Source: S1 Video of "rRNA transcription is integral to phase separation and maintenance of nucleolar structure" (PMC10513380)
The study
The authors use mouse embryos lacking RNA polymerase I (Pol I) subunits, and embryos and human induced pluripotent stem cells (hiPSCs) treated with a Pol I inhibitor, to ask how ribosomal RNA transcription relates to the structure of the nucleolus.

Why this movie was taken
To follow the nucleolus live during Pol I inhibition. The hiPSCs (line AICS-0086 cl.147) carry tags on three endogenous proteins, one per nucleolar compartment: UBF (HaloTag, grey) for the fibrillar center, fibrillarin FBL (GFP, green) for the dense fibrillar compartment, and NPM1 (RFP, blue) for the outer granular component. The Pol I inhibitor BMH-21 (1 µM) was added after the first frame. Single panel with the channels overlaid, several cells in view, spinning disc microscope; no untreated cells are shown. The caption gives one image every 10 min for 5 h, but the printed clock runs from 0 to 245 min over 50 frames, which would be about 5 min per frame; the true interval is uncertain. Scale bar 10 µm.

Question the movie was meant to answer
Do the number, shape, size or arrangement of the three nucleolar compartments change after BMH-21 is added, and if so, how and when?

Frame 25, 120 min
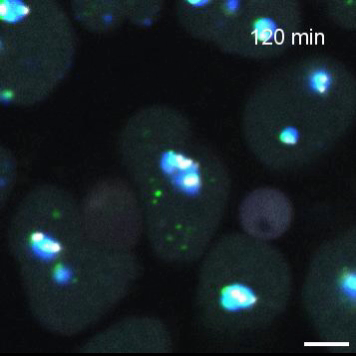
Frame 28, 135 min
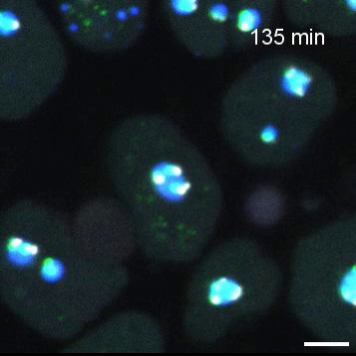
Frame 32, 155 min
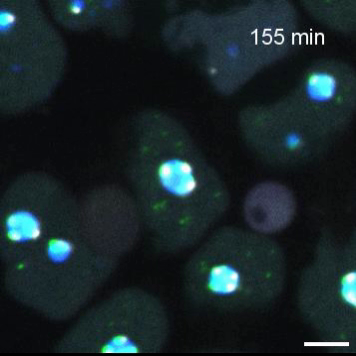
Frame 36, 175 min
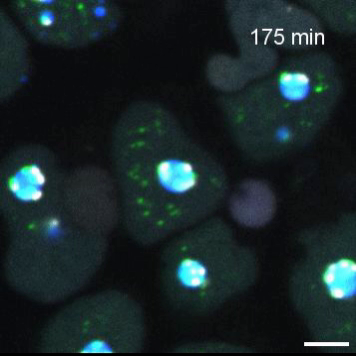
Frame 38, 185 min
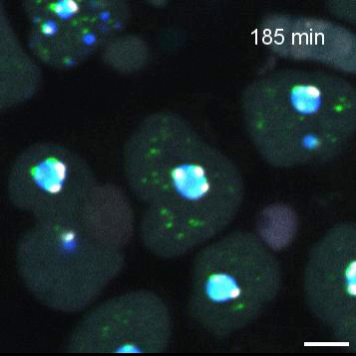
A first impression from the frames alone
Multi-capped nucleoli become angular with a UBF cap at each corner, while the single-capped one stays round. The notes describe NPM1 relaxing into a sphere, but several segregated bodies are not spherical. The lower-middle nucleolus is a teardrop with its tip ending at a UBF focus (frames 22-28). The larger upper-right one looks almost square with caps at its corners (frames 39-41), and the larger leftmost one is triangular with caps at its corners (frames 38-48). The smaller left-hand body, with one cap, stays smooth and round (frames 42-50). A free droplet should be round, so something probably holds it out of round at the caps. Tension from chromatin carrying the rDNA is one candidate, and partial wetting of NPM1 on denser caps is another. Published work in actinomycin D-treated cells points to chromatin pulling on caps; corners in a granular body that persist for an hour would make that force readable from shape alone.

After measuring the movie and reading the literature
Nucleolar corners mostly come from bright caps
After the drug stops ribosomal RNA synthesis, nucleoli look square or triangular in the colour movie largely because bright UBF caps sit at the edge of the NPM1 body and add light to the same blue outline, so these corners do not show that anything is pulling NPM1 out of shape.

The decisive tests, unclipped 3D NPM1 and chromatin cutting or softening, cannot be run on this movie. What follows is a 2D display-level check of 4 multi-capped nucleoli and 1 single-capped one.

When Pol I is blocked, UBF and fibrillarin gather into caps on a compacting NPM1 body. The first reader saw corners at the caps. Late in the movie this is real for the combined outline: its curvature follows UBF in 32 of 34 body-frames, beyond rotation controls. Two cited examples fail: the early upper-right 'square' and the lower-middle teardrop show no significant link, and the teardrop body had not finished relaxing.

The combined outline is not NPM1. UBF is displayed in grey and supplies 37-58% of the blue at the caps, against 1-13% elsewhere. I calibrated the ways of removing it on simulated round and cornered bodies. Full subtraction proved uninformative, since it erases true corners, and I discard it. Counting clipped pixels as NPM1 separates strong corners from most discs, and in the movie finds a cap-corner link in 1 of 34 late body-frames. Strong NPM1 corners are therefore unlikely in these 4 bodies. Mild ones are not excluded: partial subtraction leaves a link in 23 of 34, which simulated discs can also give, and the lower-middle body fits mild corners.

Separate NPM1 images add a caution. Fig 3G, showing these same cells, has small irregularities that by eye lie mostly between caps, with a notch at one cap and a point at another. In S4F, one of three treated NPM1 bodies is a smooth oval, one is notched and one is roughly triangular. So NPM1 is not always round after the drug, but caps are not shown there, and the notches suggest exclusion as readily as pulling.

The single-capped body is weak contrast: its cap also stands 2.1 px out, its corner link is weaker but positive, and it is one small body. In S3, roundness does not depend on cap number.

The paper reports rounding with caps at the periphery. Earlier actinomycin D work describes crescent caps on ovoid or spherical remnants and proposes chromatin pulls fibrillar centres.

Seen: late corners at UBF light; much of that outline is UBF. Inferred: caps account for most of the corner shape in these 4 bodies (about 70%). Untested: force, wetting, chromatin, 3D shape. The idea that corners read out tension is not supported.

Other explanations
1. Tension from chromatin draws NPM1 into corners at caps (about 8%). For: PMC5708645 proposes chromatin pulls fibrillar centres; the lower-middle body and one Fig 3G point allow mild corners. Against: strong corners are not seen in any of 4 bodies in the clip-aware test. Needed and not possible here: 3D unclipped NPM1, a chromatin marker, laser cutting or chromatin softening.
2. Caps embed in or wet NPM1, leaving notches and flats with points between them (about 50%; compatible with the best explanation). For: Fig 3G notch, S4F notched and triangular NPM1. Against or missing: S4F has no cap channel; clipping prevents a measured indentation. Mechanism untested.
3. Unfinished relaxation of the lobed starting nucleolus: about 70% for lower-middle and centre in frames 22-28, whose cap-free outlines still deviate 8% and 16%, falling to 1% and 3% in frames 29-37. It may also explain the irregular S4F bodies.
4. Focus change, blur and colour subsampling: contributory; the simulation with subsampling shows they do not alone make a cap-linked corner in the clip-aware estimate.

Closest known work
PMC5708645 (opened), the nearest: actinomycin D; 1-3 caps on ovoid or spheroidal remnants; crescent caps proposed to be squeezed between perinucleolar chromatin and a spherical body; chromatin proposed to pull fibrillar centres. Same: cap layout and compaction. Differs: drug, cells; no corner-at-cap shape in the passages read. Left as new: nothing established here, only an untested question about NPM1 notches and points.
PMC13144362 (opened, passages): Ki-67 and chromatin keep nucleoli irregular, chromatin digestion rounds them. Differs: not cap-linked corners in those passages.
PMC13743745 (opened, passages): BMH-21 reorganisation; no cap-corner result in those passages.
PMC8613291 (not opened, abstract): chromatin slows nucleolar coalescence. PMC1087244 (could not be opened).

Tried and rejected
Full blue-minus-red: rejected after calibration, because it turns negative even for truly cornered NPM1; my earlier use of it as evidence is withdrawn. Blue alone as NPM1: rejected, carries UBF and is clipped. The claim that NPM1 is always near-round: withdrawn after S4F (2 of 3 irregular). Cap-number rule: not testable with 1 single-capped body here; no dependence in S3. Duplicate neighbouring frames: none. Left-body tracking was lost after frame 35 and redone.

